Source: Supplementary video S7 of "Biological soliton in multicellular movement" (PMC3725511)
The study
The authors film starving lawns of the cellular slime mould Dictyostelium discoideum, comparing wild-type cells with mutants affected in chemotaxis or cAMP signalling, to study how cells move and organise as a mass after they have eaten their bacterial food.

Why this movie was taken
It is one of three movies (S5-S7) of null mutants in cAMP signalling genes. By file order and duration this should be the acaA null, which lacks an adenylyl cyclase that makes cAMP; the other two lack the cAMP receptor carA or a G protein alpha subunit. The frames carry no genotype label. Cells are grown with Klebsiella aerogenes on agar plates at 21 °C and filmed through a digital stereomicroscope after the bacteria are exhausted. There is one panel and no fluorescent marker; the paper assigns no meaning to the blue tint. Recorded over 24 h and compressed to 24 s (241 frames, so about 6 min apart). No clock or scale bar is shown.

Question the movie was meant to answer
What does the surface of a lawn of acaA-null cells look like over time after the food is gone, and does any multicellular organisation or collective movement appear?

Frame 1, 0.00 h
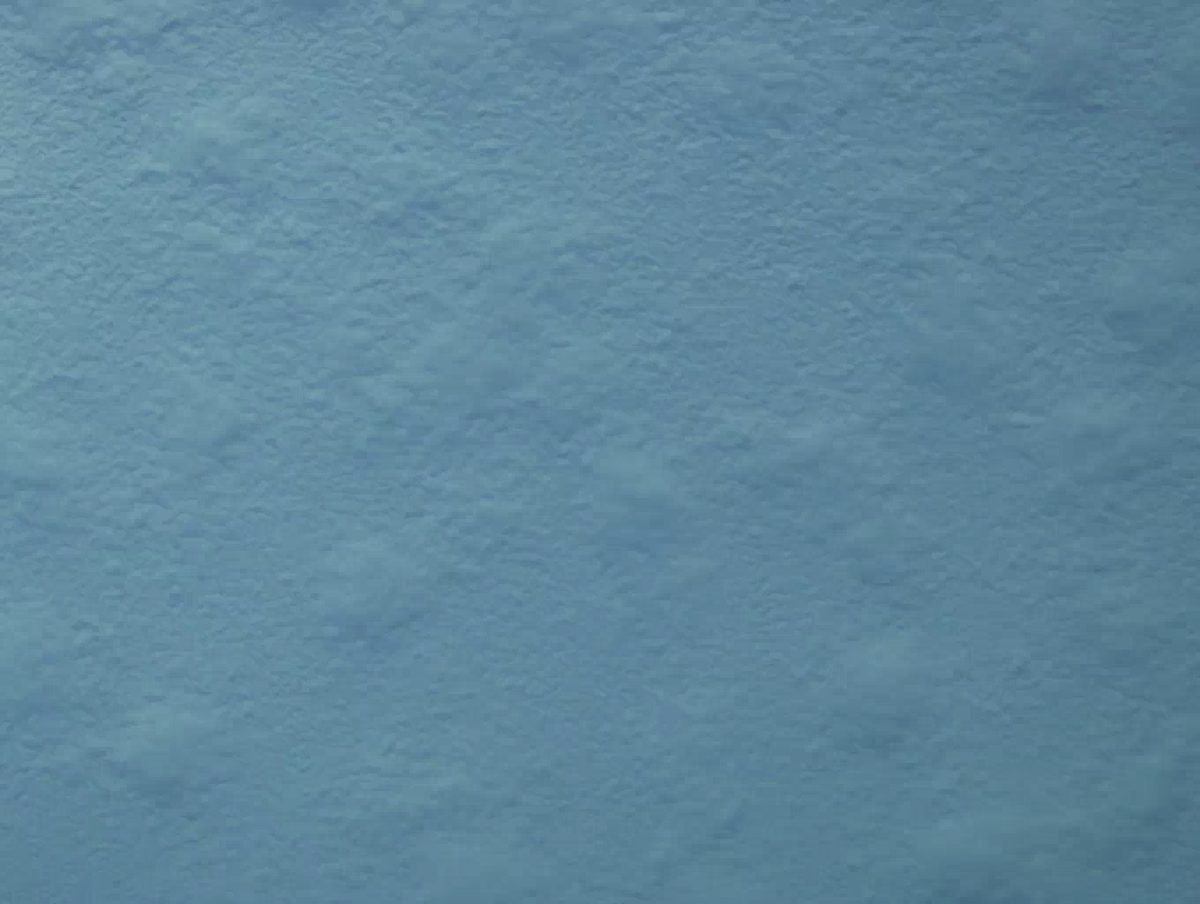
The lawn is a dense sheet of Dictyostelium amoebae that have just eaten the Klebsiella beneath and around them, so each cell now faces starvation. In wild-type lawns, starvation switches on the cAMP relay: adenylyl cyclase A makes cAMP, cells secrete it, neighbours sense it through the receptor carA and its G protein, crawl toward the source and release more. Waves of this signal gather cells into streams and mounds, which become slugs and fruiting bodies.

This strain is probably the acaA null, judging by file order and duration since no label confirms it. In other work, starved acaA-null cells can still climb a cAMP gradient, but they polarise poorly, make little of the early adhesion proteins and stay single (PMC3316131). They should above all lack the main enzyme that makes the aggregation signal. The movie therefore asks whether contact, weak adhesion or some other cue can organise a starving mass without that relay.

At the start, the cells form a continuous, unaggregated layer. Oblique light picks out a fine, pebbled relief, probably single cells or small clusters at the surface, over broad, soft swells that may be thicker heaps of cells or leftover bacteria. No streams or cleared territories interrupt it. One still frame cannot show whether the cells are moving, and wild-type lawns also look smooth before aggregation, so this is only the baseline.

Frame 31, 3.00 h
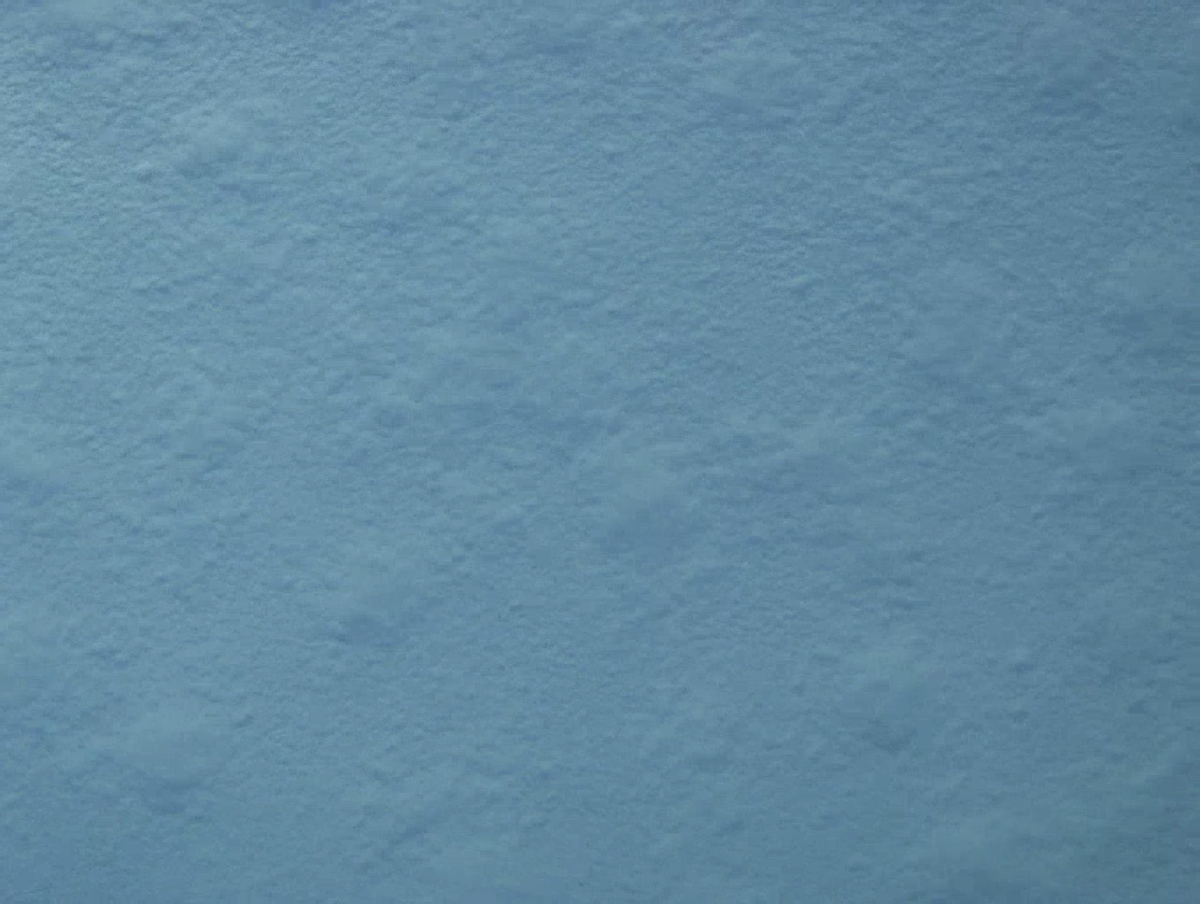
The starving lawn stays a continuous sheet through its first three hours on film, with no net gathering of cells. Its pebbling stands out more during the first hour, most of it within the first half hour, then eases back by about 2.3 h; surface cells probably become better exposed as the last bacteria among them are eaten. The broad swells keep their places but become about 14% shallower in shading, so heaps of cells or leftover bacteria are probably being levelled or consumed rather than drawn to any centre.

The finest pebbling is almost wholly rearranged within about an hour, while the lawn as a whole does not drift. This probably means that surface cells are still moving and exchanging neighbours locally, although video compression adds to the apparent reshuffling and single cells cannot be followed.

No streams or cleared territories have formed. That fits cells that cannot make a cAMP relay, but it is weak evidence so far: the wild-type lawn filmed in the same way shows only its first short streams at about 3 h, and the exact time at which food ran out is unknown.

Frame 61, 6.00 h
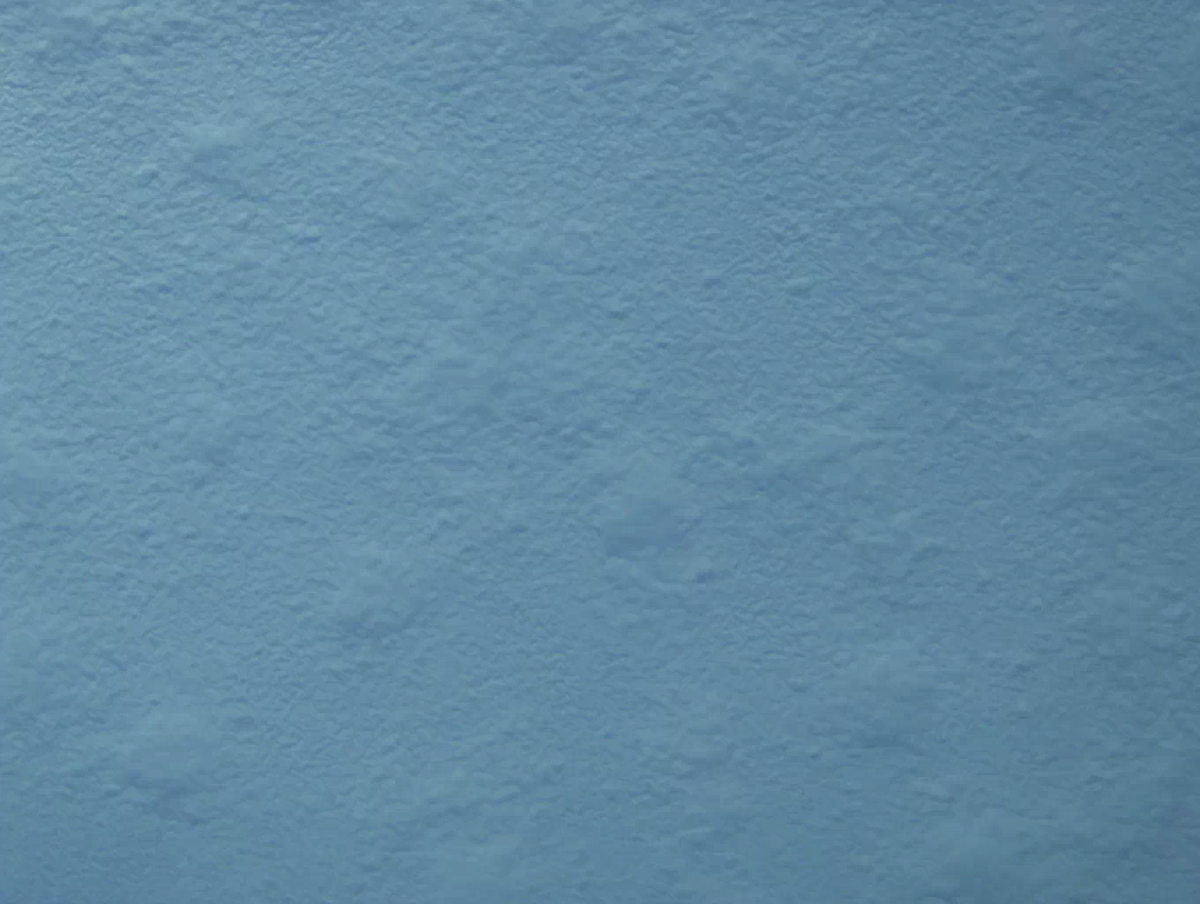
The starving amoebae still have not aggregated at six hours on film. The lawn remains one continuous sheet, its broad swells in nearly the same places and slightly shallower still, with no streams or cleared territories. Cells have therefore not moved in bulk toward any centre. This is now stronger evidence for a missing cAMP relay, because the wild-type lawn filmed in the same way already has wide radial streams and bare ground by about 5 h.

The fine relief keeps changing without becoming rougher overall; its short, wrinkle-like ridges look crisper in the last frame because the video refreshes there. A few small bumps stand out a little more clearly than at 3 h, among them one beside the broad swell in the upper left, present since the start, and others near the central swell. They may be small clumps of cells, which would need no long-range signal, or folds in the layer. Collective movement is not evident.

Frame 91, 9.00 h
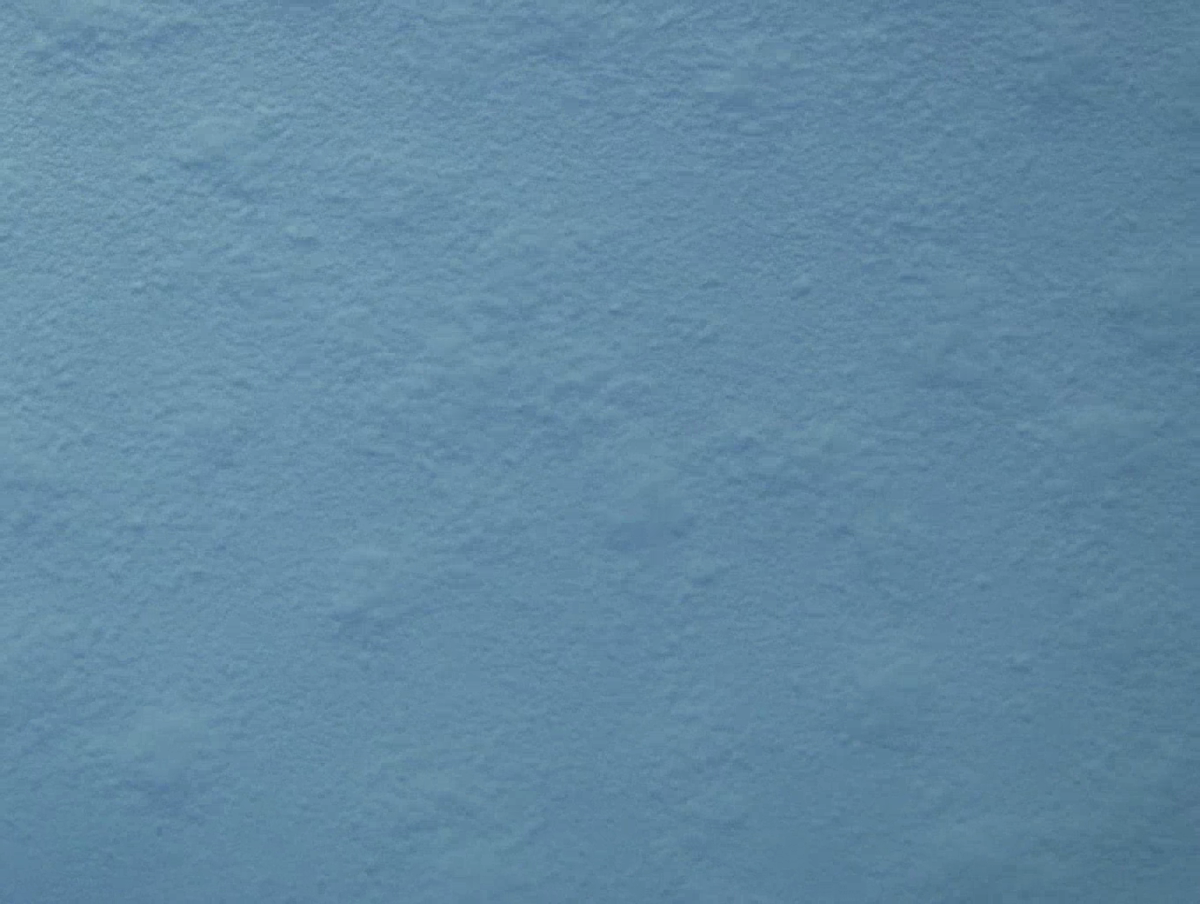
The starving amoebae remain an unaggregated sheet at nine hours on film. The broad swells keep their places while becoming slowly shallower, by about 8% in shading since 6 h, and no cells have gathered into streams or left bare territories. The wild-type lawn filmed in the same way has drawn most of its cells into thick streams by 7.6 h, so the absence here looks like a real block rather than a short delay.

The fine relief is rearranged without roughening, and a curved rim below the central swell loses its outline. A small bump just right of the central swell gains contrast but does not spread sideways, so it is not recruiting neighbours as an aggregation centre would.

Without adenylyl cyclase A, cells probably lack both the attractant and the cAMP pulses that, in other work, boost expression of receptor and adhesion genes. Local crawling could continue to rework the surface, but no shared direction of movement is visible.

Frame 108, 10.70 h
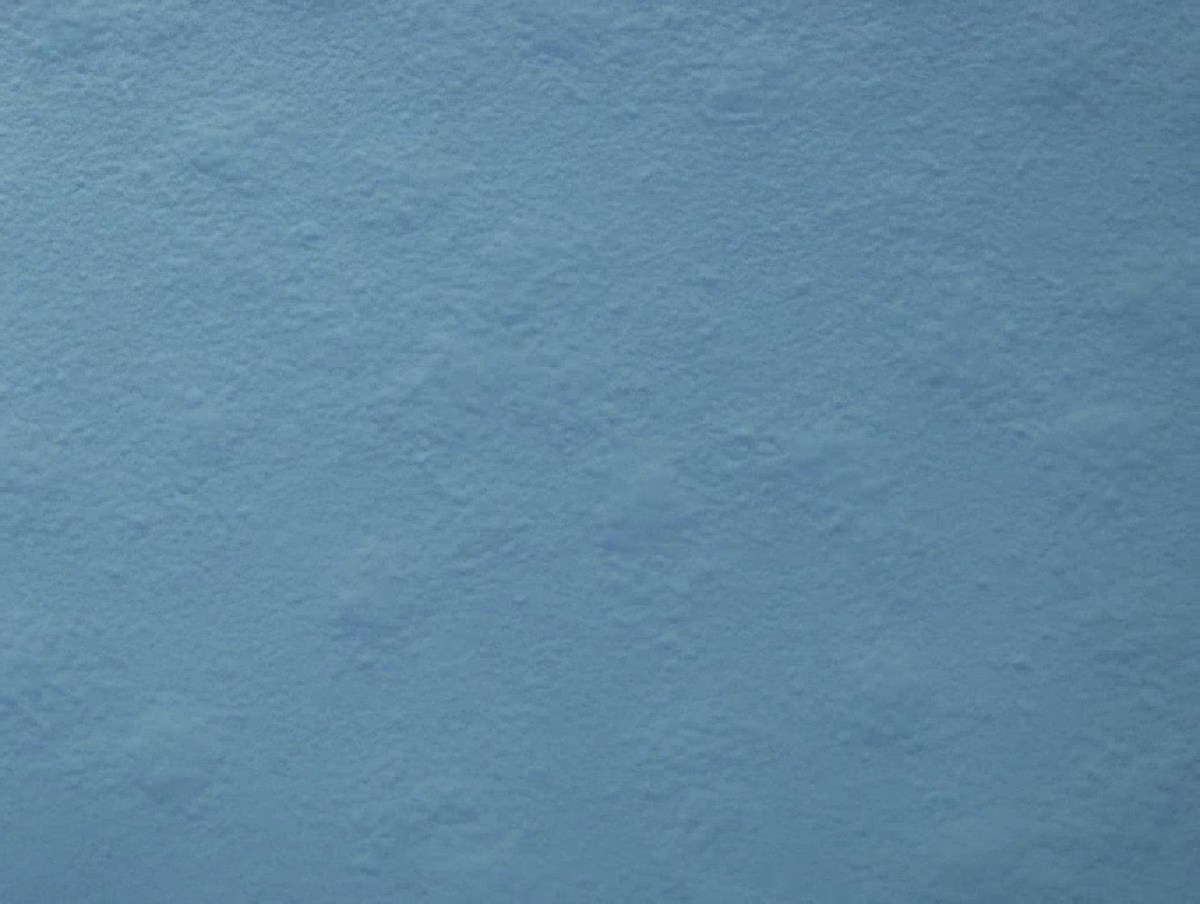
The starving amoebae still form one unaggregated sheet, and nothing in this interval suggests that they are beginning to organise. The broad swells stay in place, so cells are not being drawn from one region to another, and no streams or bare territories appear.

The small bumps do not spread: the one in the upper left softens slightly between 9.3 and 10.7 h, while a close pair right of the central swell looks sharper at the end. Each stays at its spot, so a clump of cells may be held there, or the layer may be folded over something fixed. In wild-type lawns, relayed cAMP lets a small gathering recruit more cells; here that feedback appears to be absent. The wrinkles that sharpen around 9.6 h do so across the whole lawn as the video refreshes, so they are not evidence of a travelling wave.

This failure fits an acaA null but cannot confirm it, because losing the receptor or its G protein could also block aggregation.

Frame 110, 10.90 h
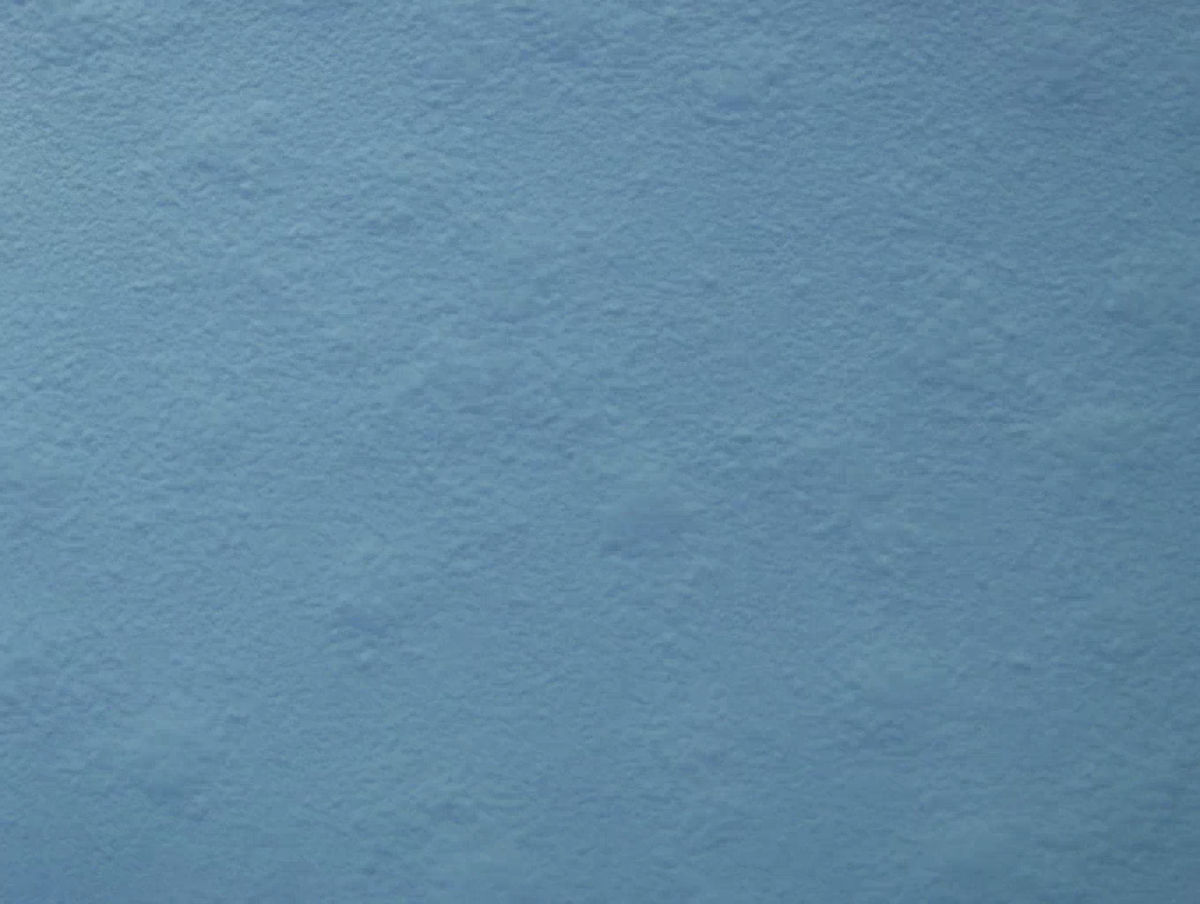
The starving amoebae did not visibly organise over these 12 minutes. The sheet stays continuous, and its central swell holds its place, so cells are not moving in bulk toward any point.

The larger of the two bumps right of the central swell keeps its position and contrast, while its small companion blends into the pebbling by 10.9 h; neither is gathering cells. The whole lawn brightens by about 2.5% at 10.8 h and then fades back, with no band crossing the cells, so this is more likely an optical change than a shared change in cell shape. The pebbling also changes from one frame to the next without shared drift, probably partly through local crawling.

In other work, early cAMP waves recur roughly every 6 minutes (PMC10865387), close to the frame interval, so this movie could not follow them reliably. The lack of cell accumulation is therefore better evidence against a working relay than the lack of visible waves.

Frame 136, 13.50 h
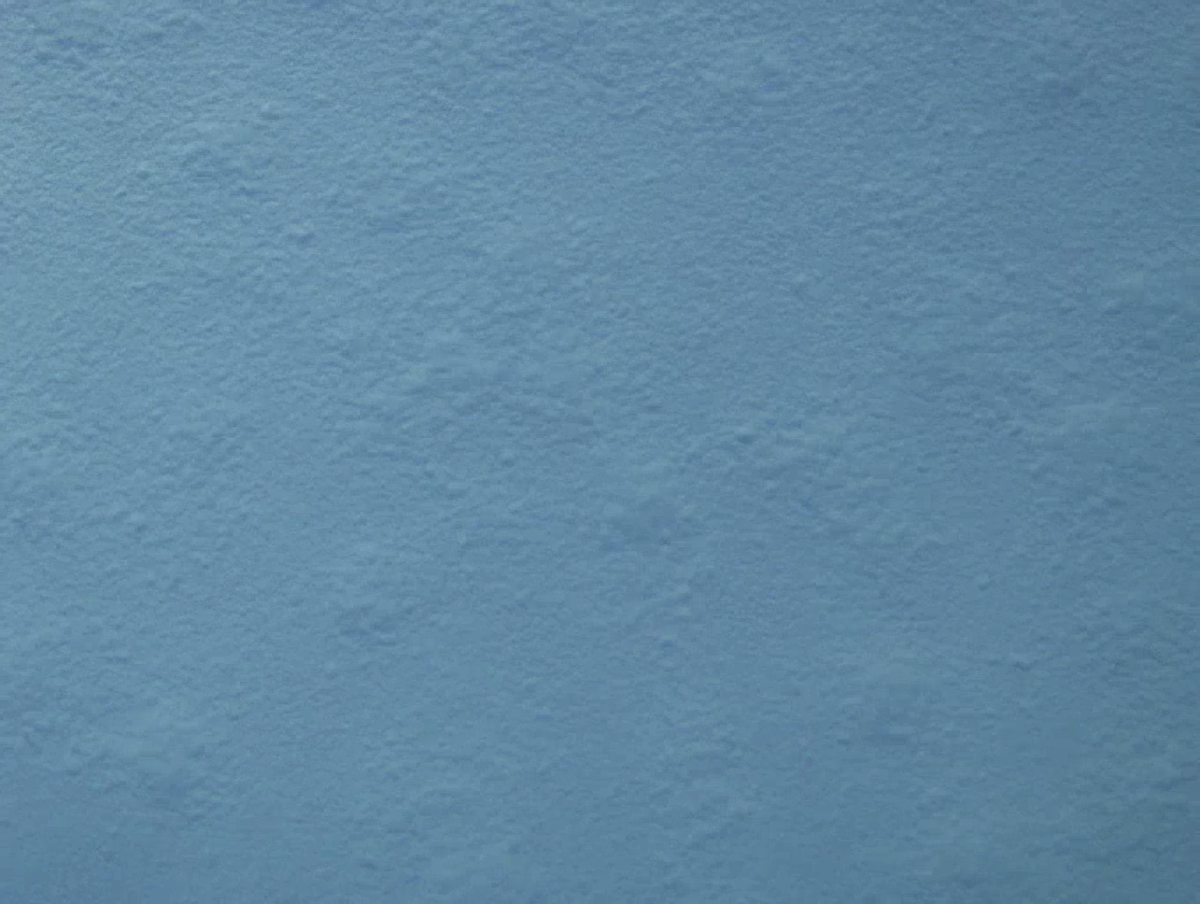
The starving amoebae still hold a continuous sheet at 13.5 h, with no streams or bare territories. The broad swells stay in place and become about 9% shallower in shading, so cells are spreading or leftover bacteria are dwindling rather than cells collecting at any centre. The wild-type lawn filmed in the same way consists of slugs on bare ground by about 11 h, so a short delay in starvation is a poor explanation.

The small bump beside the upper-left swell stays in the same spot, where one has been visible since the start, and narrows slightly without recruiting neighbours. The bump right of the central swell is likewise fixed. They may be clumps of cells or folds in the layer. In other work, acaA-null cells make very little DdCAD-1 and no detectable csA, and stay single when shaken together (PMC3316131), so strong adhesion is an unlikely reason for the bumps.

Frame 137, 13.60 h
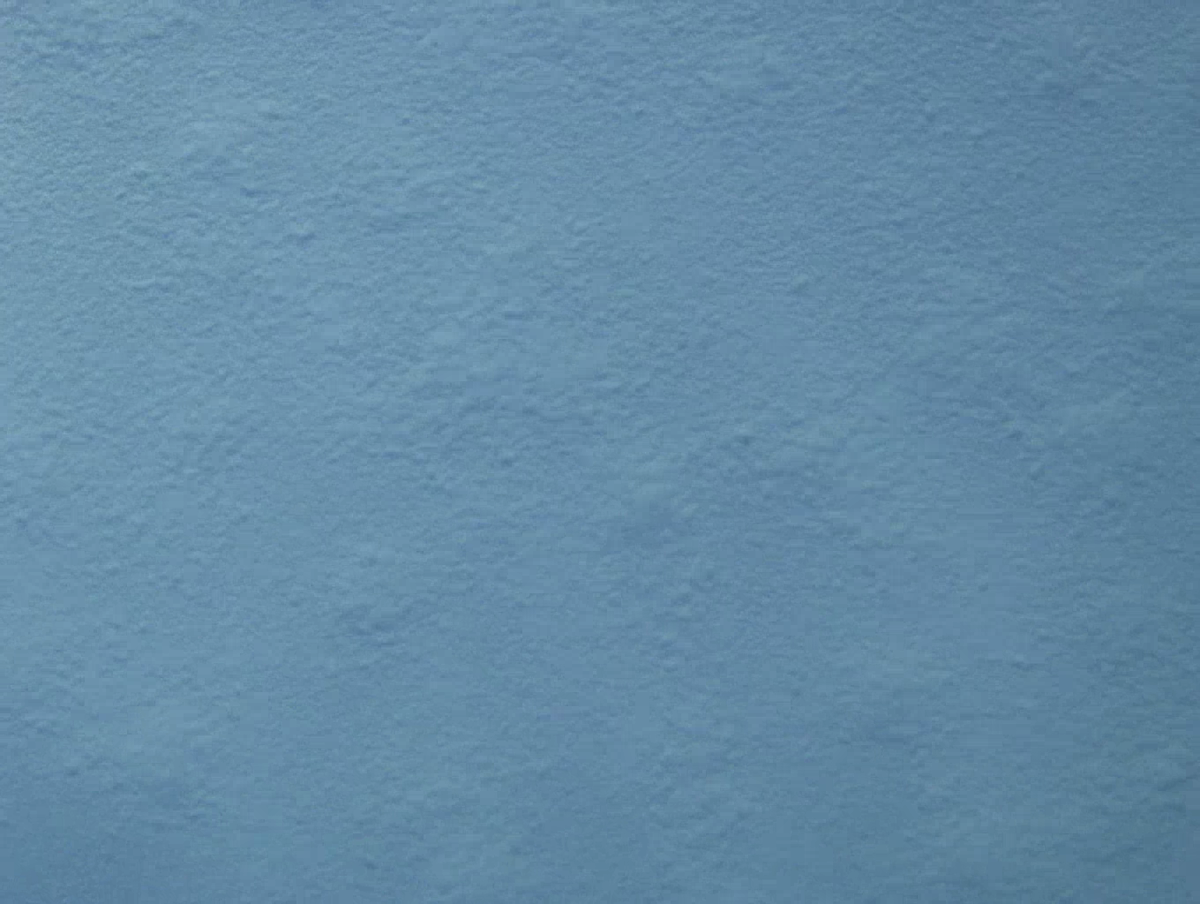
The starving amoebae did not visibly reorganise over these six minutes. Their sheet stays continuous and its broad relief holds its place, so no cells are being gathered toward a centre. The fine pebbling looks smoother toward the right of the lawn while the whole field brightens by about 2%, and it softens in patches with no advancing edge. A brief optical haze, worsened by compression, is therefore likelier than cells flattening or changing shape together, and this is not evidence of a cAMP wave.

The small bump beside the upper-left swell and the one just right of the central swell both keep their places and nearly all their contrast. Neither behaves like an aggregation centre, which would keep drawing in neighbours. Local crawling probably continues, but this single step cannot separate it from image noise.

